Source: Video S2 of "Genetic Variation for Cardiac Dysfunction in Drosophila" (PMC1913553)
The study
The authors survey about fifty inbred wild-type Drosophila melanogaster lines, derived from a North Carolina peach orchard, for heart performance at one and five weeks of age. They use electrical pacing of intact flies, high-speed filming of dissected hearts, and genetic crosses.

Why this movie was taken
It is an example from line NC14 (written NC014 in the caption), a one-week-old adult, to be compared with a one-week-old heart in Video S1. Flies were anaesthetised with FlyNap, head and ventral thorax removed, and the abdominal dorsal vessel (heart tube) exposed in oxygenated artificial hemolymph. Filming was at room temperature after 20 min of equilibration, with a 10x dipping lens. No stain or fluorescent marker is mentioned; the image is greyscale. Original recordings were 20 s at over 100 frames per second; the time base of this file and the scale are not given. The picture is a horizontal band with a dark vertical divide; whether its two halves are separate views is not stated.

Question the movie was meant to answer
How do the heart walls move over time in this line, and how regular are the rhythm and the extent of contraction?

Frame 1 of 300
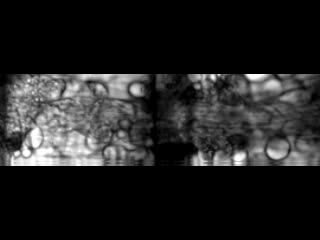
The adult fly heart is a tube of thin, striated cardiomyocytes along the dorsal midline of the abdomen, with a layer of longitudinal muscle beneath it. Alary muscles suspend it, pericardial nephrocytes and fat body lie alongside, and paired ostia admit hemolymph. From other work, the beat is myogenic: pacemaker activity in the heart depolarises the myocytes, calcium enters and is released from the sarcoplasmic reticulum, and the mainly circular myofibrils narrow the lumen. Calcium removal and potassium currents then allow relaxation and refilling. With head and ventral thorax removed, central nervous input is largely gone, so the rhythm here should mostly reflect the heart's own excitability and calcium handling, which inherited variation in NC14 could alter.

In this unstained preparation, refraction at tissue edges provides the contrast. The heart probably occupies the finely streaked band running lengthwise, its upper border a thin dark line in one half of the picture; the lengthwise streaks in the other half may be longitudinal muscle. The rounded bodies alongside are probably pericardial cells, fat cells or released lipid drops. The opposite wall is hidden among them, so I cannot yet say whether the tube is contracted or relaxed. That needs wall movement in later frames.

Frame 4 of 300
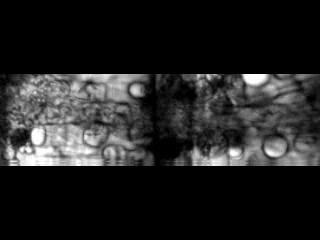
The heart tube contracts in this interval, so the opening frame caught it relaxed or near it. The cardiomyocytes' circular myofibrils probably shorten together as calcium rises in the cells, drawing both side walls toward the midline. The once-hidden opposite wall now shows as a dark edge, and where both walls can be followed the tube is roughly a third narrower. Most of the narrowing comes in the first frame step, with a little more in the next. The walls then stay close together through frame 4, so calcium has probably not yet been cleared enough for relaxation.

The neighbouring round cells are pulled along: one that was partly covered by the heart is now exposed, and others shift lengthwise, as expected if connective tissue and alary muscles tether them. In the other half, one border also moves inward, but the opposite wall is too indistinct to measure its narrowing. One contraction says nothing yet about regularity.

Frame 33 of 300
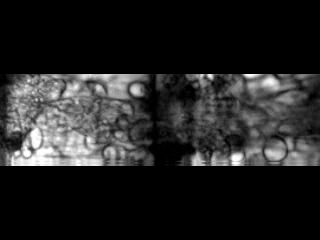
The heart relaxes and then fires a run of three quick contractions before it rests, so the muscle recovers fast enough to repeat its stroke every six frames or so. By frames 9–10 the walls have moved apart, as expected once calcium is pumped back and the alary muscles and elastic connective tissue pull the tube open. The cardiomyocytes then narrow it at about frames 14, 20 and 25, with brief, incomplete reopenings near 17 and 22. The lower wall reaches nearly the same inner position each time, so extent is similar even though refilling time is short. By 28 the tube is wide again and it settles slowly through 33.

Both halves of the picture take part in every beat. At the start of each of the three, the tissue in the half beyond the dark divide is drawn lengthwise toward the clear-walled half, and at frame 11 the clear-walled half is the first to change. These beats therefore probably begin on that side and pull the rest of the tube after them.

The bright oval body beside the heart becomes narrower and more pointed on relaxation and rounder on contraction, probably because tissue attached to the wall deforms it.

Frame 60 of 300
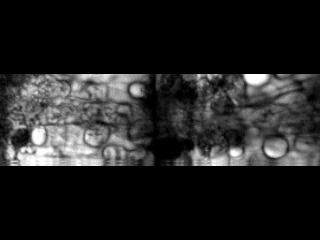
The heart now pauses in diastole before beating again, so the rhythm is clearly uneven in this stretch. After the last quick contraction the tube is wide by frame 28 and the walls only settle, with no beat at all until 57–58. Onset-to-onset spacing is about 34 frames, nearly six times the spacing within the run. A pause straight after rapid firing resembles overdrive suppression, in which fast activity leaves a pacemaker slow to reach threshold again, but the images cannot show its electrical cause.

By frame 60 the cardiomyocytes have contracted strongly: the lower wall is again a distinct dark edge, the round cell it had covered is exposed, and the oval body has become blunt and round. The muscle can therefore still shorten well after the pause.

This beat also starts differently. At frame 57 the tissue beyond the dark divide moves first, and by 58 it is being drawn lengthwise away from the clear-walled half, the reverse of the pull in the quick run. The contraction probably begins at the opposite end of the field. From other work, the fly heart alternates between anterograde and retrograde beats (PMC12965717), so a switch of pacemaker site is a good candidate; the fly's head-to-tail orientation is not stated.

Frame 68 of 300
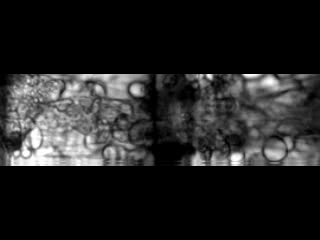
The heart completes its post-pause beat and returns to diastole. The tube is still narrow at frame 61, about half reopened by 62–63, and most of the relaxation is done by 65. The walls then settle only slowly. The fast phase probably reflects rapid calcium removal and cross-bridge detachment, with alary muscles and stretched connective tissue recoiling; the slower settling is probably passive filling and tissue relaxation.

The lower wall disappears again among the neighbouring cells, and the bright oval body is pulled narrow and pointed. The half beyond the divide relaxes about one frame later than the clear-walled half, so relaxation is closely coordinated but not simultaneous.

The tube stayed more than half narrowed for about four and a half frames, slightly longer than the roughly three and a half of each quick beat earlier. Contraction length therefore varies much less than the pauses do. As the tube reopens, an infolding becomes distinct at its upper edge, at the site where one was also visible around frames 9–10; it could be an ostial lip or merely folded tissue.

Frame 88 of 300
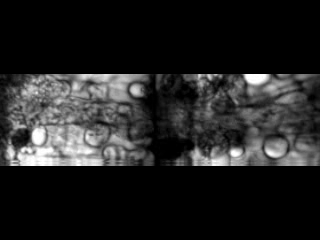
The heart rests through another long diastole, then contracts strongly by frame 88. Its outer borders and the pointed bright body barely move through frame 85, so the pacemaker cells probably stay below threshold until just before this beat. The cardiomyocytes then narrow the tube within about three frames: the lower wall reappears as a dark edge, the round cell beneath it is uncovered, and the bright body rounds up.

Onset-to-onset spacing is about 28 frames, somewhat shorter than the interval that followed the quick run. Slow single beats now appear as a second pattern beside the six-frame run. Contraction extent looks well preserved, so timing is more variable than extent.

As at frame 57, the tissue beyond the divide is drawn away from the clear-walled half when the beat begins at 85–86. This again suggests that the single beats start at that far end, unlike the quick run.

The infolding at the upper edge becomes shallower as diastole goes on and is no longer distinct during contraction. Slow filling or a moving ostial lip could explain this, but so could simple tissue folding.

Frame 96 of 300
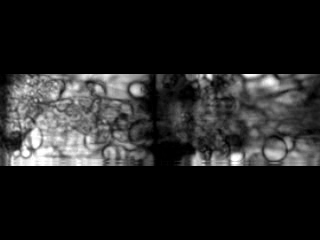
The heart ends this beat and returns to diastole, repeating the fast-then-slow relaxation of the previous beat. The cardiomyocytes still hold the tube narrow at frame 89, although small neighbouring bodies have begun to shift. By 91 it is about half reopened, and by 93 most of the reopening is done, with slow settling through 96. Calcium removal and elastic recoil therefore probably work similarly from beat to beat. The bright body is again drawn narrow and pointed. The half beyond the divide again relaxes about one frame after the clear-walled half, the same small delay as in the last single beat.

The tube was more than half narrowed for a little over four frames, so this contraction lasted about as long as the last.

The infolding returns in the same part of the upper wall, deepening into a V by 92–93 as the tube opens. This recurrence favours a fixed structure, possibly an ostial lip drawn inward during filling, over random tissue folding, but no hemolymph flow is visible to prove it.

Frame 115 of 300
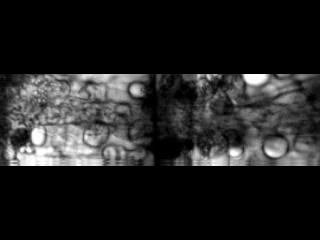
The heart completes another long diastole and then fires again, keeping the pace of its slow single beats. The clear-walled half and the pointed bright body stay nearly still from frame 96 to 112. By 115 the cardiomyocytes have narrowed the tube: the lower wall is a sharp dark edge, the covered round cell is exposed and the bright body is rounded, as in earlier systoles, so shortening still looks consistent. The rest lasted roughly 20 to 23 frames, and onset-to-onset spacing is about 26 frames, close to the 28 of the previous cycle. Within this stretch the slow pacemaker is fairly regular; the quick run and the longer pause after it are what broke the rhythm.

At frame 112 the tissue beyond the divide has already shifted while the clear-walled half is still almost relaxed, and it is then drawn away from that half, as at the two previous single beats. If the halves show two regions of one heart, excitation probably starts at that far end and spreads across the field within a frame or two. Three beats with the same order make a chance sampling effect unlikely.

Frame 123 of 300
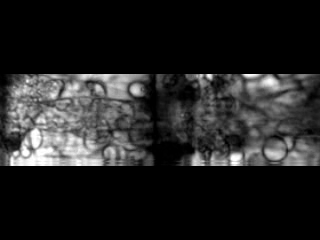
The heart finishes a short beat and returns toward diastole, as after the previous two beats. The cardiomyocytes still hold the tube narrow at frame 116, although small bodies beside it are already shifting. By 118 the walls are well apart, the lower wall has lost its sharp edge and the bright body is narrow and pointed; reopening is mostly complete by 120–121. The tube was more than half narrowed for a little over four frames, so calcium clearance and elastic recoil are probably still consistent from beat to beat. The half beyond the divide is again slightly later, still about half contracted at 118.

The infolding of the upper wall returns at the same site, deepest at 118 and blunter through 122, which would fit an ostial lip drawn inward during rapid filling and swinging back once inflow slows. By 123 it has nearly gone and new lengthwise streaks cross the tube in the clear-walled half, while the outer walls and the other half have barely moved. The same kind of early change in this half preceded the quick run at frame 11, so it more likely marks renewed muscle activity than slow movement of a lip. No flow is visible to settle this.

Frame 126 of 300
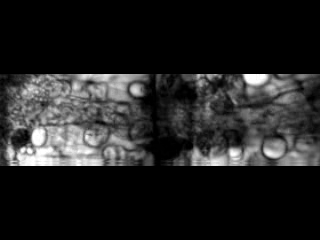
The heart fires again after only a brief diastole, breaking the slow rhythm with an early beat. The cardiomyocytes begin to contract at 123–124, when the lower wall sharpens and the round cell beneath it starts to be uncovered, and the tube is narrowest at 126. Onset spacing is about 11 frames, less than half the recent slow cycles and close to the gap between the opening beat and the first quick run.

The early beat also starts the other way round. The clear-walled half changes first at 123, and at 124 the tissue beyond the divide is pulled toward it, the reverse of the single beats at 60, 88 and 115 but the same as in the run at 14–25. The quick beats therefore probably arise from a different site, on the clear-walled side, rather than from the slow pacemaker firing early. A second pacemaker, a nerve ending left in the preparation or a calcium-triggered focus could each do this; wall motion cannot separate them.

The beat narrows the clear-walled part of the tube much as before, so the muscle had probably recovered excitability and releasable calcium. The bright body keeps rounding until 126, as expected if shortening at its end of the field comes later or tissue tethered to it pulls late.

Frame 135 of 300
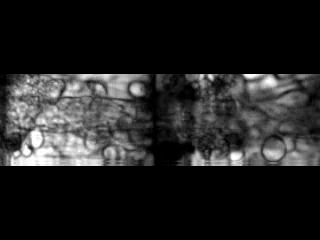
The heart fires yet again before it has fully settled, starting a rapid run. The cardiomyocytes hold the tube narrow through frame 127. By 129 the walls have moved apart and the round cell is partly covered, but the lower wall is still a visible edge, so refilling was incomplete. By 131 the tube is narrow again; it starts reopening at 133, and by 135 it has largely reopened, although the lower wall can still be traced and the bright body is fairly blunt.

Onset spacing has shortened to about 6 frames, the same as in the run at 14–25, yet in the clear-walled half the new contraction narrows the tube about as much as the one before. Calcium release and excitability must therefore recover quickly. The return of the same spacing suggests a second pacemaker with its own rate rather than random extra beats.

The tissue beyond the divide is again pulled toward the clear-walled half as the contraction starts, so the beat keeps the direction of the one at 124. Its large round neighbour is carried inward less far than in the slow single beats, so that part of the tube may shorten less at the high rate.

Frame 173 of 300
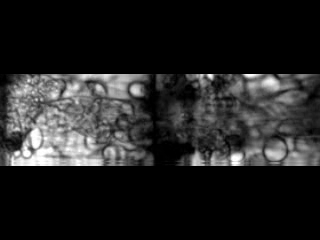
The heart keeps up the rapid run, contracting five more times before it rests. The cardiomyocytes narrow the tube at about frames 138, 144, 150, 156 and 162, with onsets evenly spaced by 6 to 7 frames, so within the run the rhythm is very regular. Between beats the walls move well apart, near 141, 147, 153 and 159–160, but the lower wall stays traceable and the bright body fairly blunt. Each diastole is probably cut short by the next beat, which explains the incomplete refilling without any need for residual calcium.

The lower wall reaches almost the same inner position at every beat, so the clear-walled part shows no sign of fatigue. Each beat starts with the tissue beyond the divide being pulled toward the clear-walled half, so all seven beats since 124 share one direction and probably one origin.

The run then stops abruptly. By 167 the walls have moved well apart and the bright body is pointed, with only slow settling to 173. The infolding at the upper edge is visible again but is shallower than the sharp V that follows the slow single beats. Its form therefore depends on how the tube reopens, which suits either an ostial lip or a fold stretched by the wall.

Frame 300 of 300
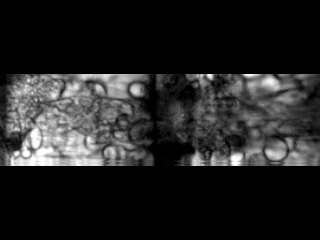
The heart stays at rest until about frame 205, then returns to slow beats and ends the movie in diastole. The rest gives an onset-to-onset gap of about 45 frames, the longest in the movie, and it follows the longer of the two rapid runs. The shorter run was followed by a gap of 34 frames. This fits a slow pacemaker suppressed by rapid firing, though two runs cannot prove it.

The cardiomyocytes then contract at about 208, 230, 260 and 288, with onset gaps of 22, 30 and 28 frames. At 208, 260 and 288 the tissue beyond the divide is first drawn away from the clear-walled half, as in the earlier single beats. At 230 it is drawn toward it, as in the rapid runs, so the second origin can also fire once and come early. All four beats narrow the clear-walled part about as much as before.

At frame 300 the tube is relaxing slowly after the last beat, with almost the same shape as at 173: the upper wall is in the same place, the lower wall is hard to trace and the bright body is pointed. The tube has neither gone into contracture nor visibly widened.

Uneven timing therefore comes mainly from two competing sites or directions of activation, each fairly regular alone, rather than weak contraction. One fly cannot tie this to NC14's genotype.

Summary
The fly heart is a myogenic tube: pacemaker activity depolarises the cardiomyocytes, calcium rises, circular myofibrils narrow the lumen, and calcium removal with elastic and alary-muscle recoil reopens it. That mechanism is known from other work; this movie shows only wall motion. Times are frame numbers because the time base is unknown.

The heart contracts 18 times, in two patterns. Slow single beats peak at frames 4, 60, 88, 115, 208, 260 and 288. Rapid runs peak at 14, 20 and 25, and at 126, 131, 138, 144, 150, 156 and 162, with one isolated beat of the same kind at 230. In the slow beats the tissue beyond the dark divide moves first and is drawn away from the clear-walled half; in the rapid ones it is drawn toward that half. The two kinds therefore probably start at opposite ends of the field. The tube returns to nearly the same resting shape at 300.

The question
The movie answers this well apart from absolute rate. The side walls move inward within about two to four frames, narrowing the tube by roughly a third where both can be followed, and most reopening takes about five frames after a slow beat. The rhythm is irregular overall, but each pattern alone is fairly regular: successive slow beats are about 26 to 28 frames apart, and beats within a run 6 to 7. The longest gaps, 34 and 45 frames, follow the two runs. By contrast, the one-week-old heart in Video S1 beats steadily, with intervals varying by about 5% and one half always ahead of the other. Extent is steady in the clear-walled half; in the other half, a tethered round body is carried inward only about half as far in most run beats. Without a time base, rate cannot be given, and one fly cannot characterise NC14.

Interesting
First, the direction of the pull at onset separates slow beats from rapid ones without exception. From other work, the fly heart alternates anterograde and retrograde beats, and nerves that supply it regulate the retrograde ones (PMC12965717). The uneven rhythm may therefore be partly reversal between two pacemakers rather than failure of one. I am confident of the motion, less so of the mechanism, and the head end is not marked. Calcium imaging along the whole tube, with each end stimulated or silenced, would test it.

Second, the pause after the seven-beat run is longer than after the three-beat run, as overdrive suppression would predict. Confidence is low with two runs. Pacing trains of graded length at one end, with intracellular recording at the other, would test it.

Third, an infolding of the upper wall recurs in diastole. It is a sharp V after slow beats (9–10, 65–68, 92–96, 118) and shallower after the long rapid run (167–173). It may be an ostial lip whose position depends on beat direction, or a stretched fold. I am confident it recurs, unsure what it is. Labelled cardiomyocyte membranes and tracer beads in the hemolymph would show whether it opens and admits flow.

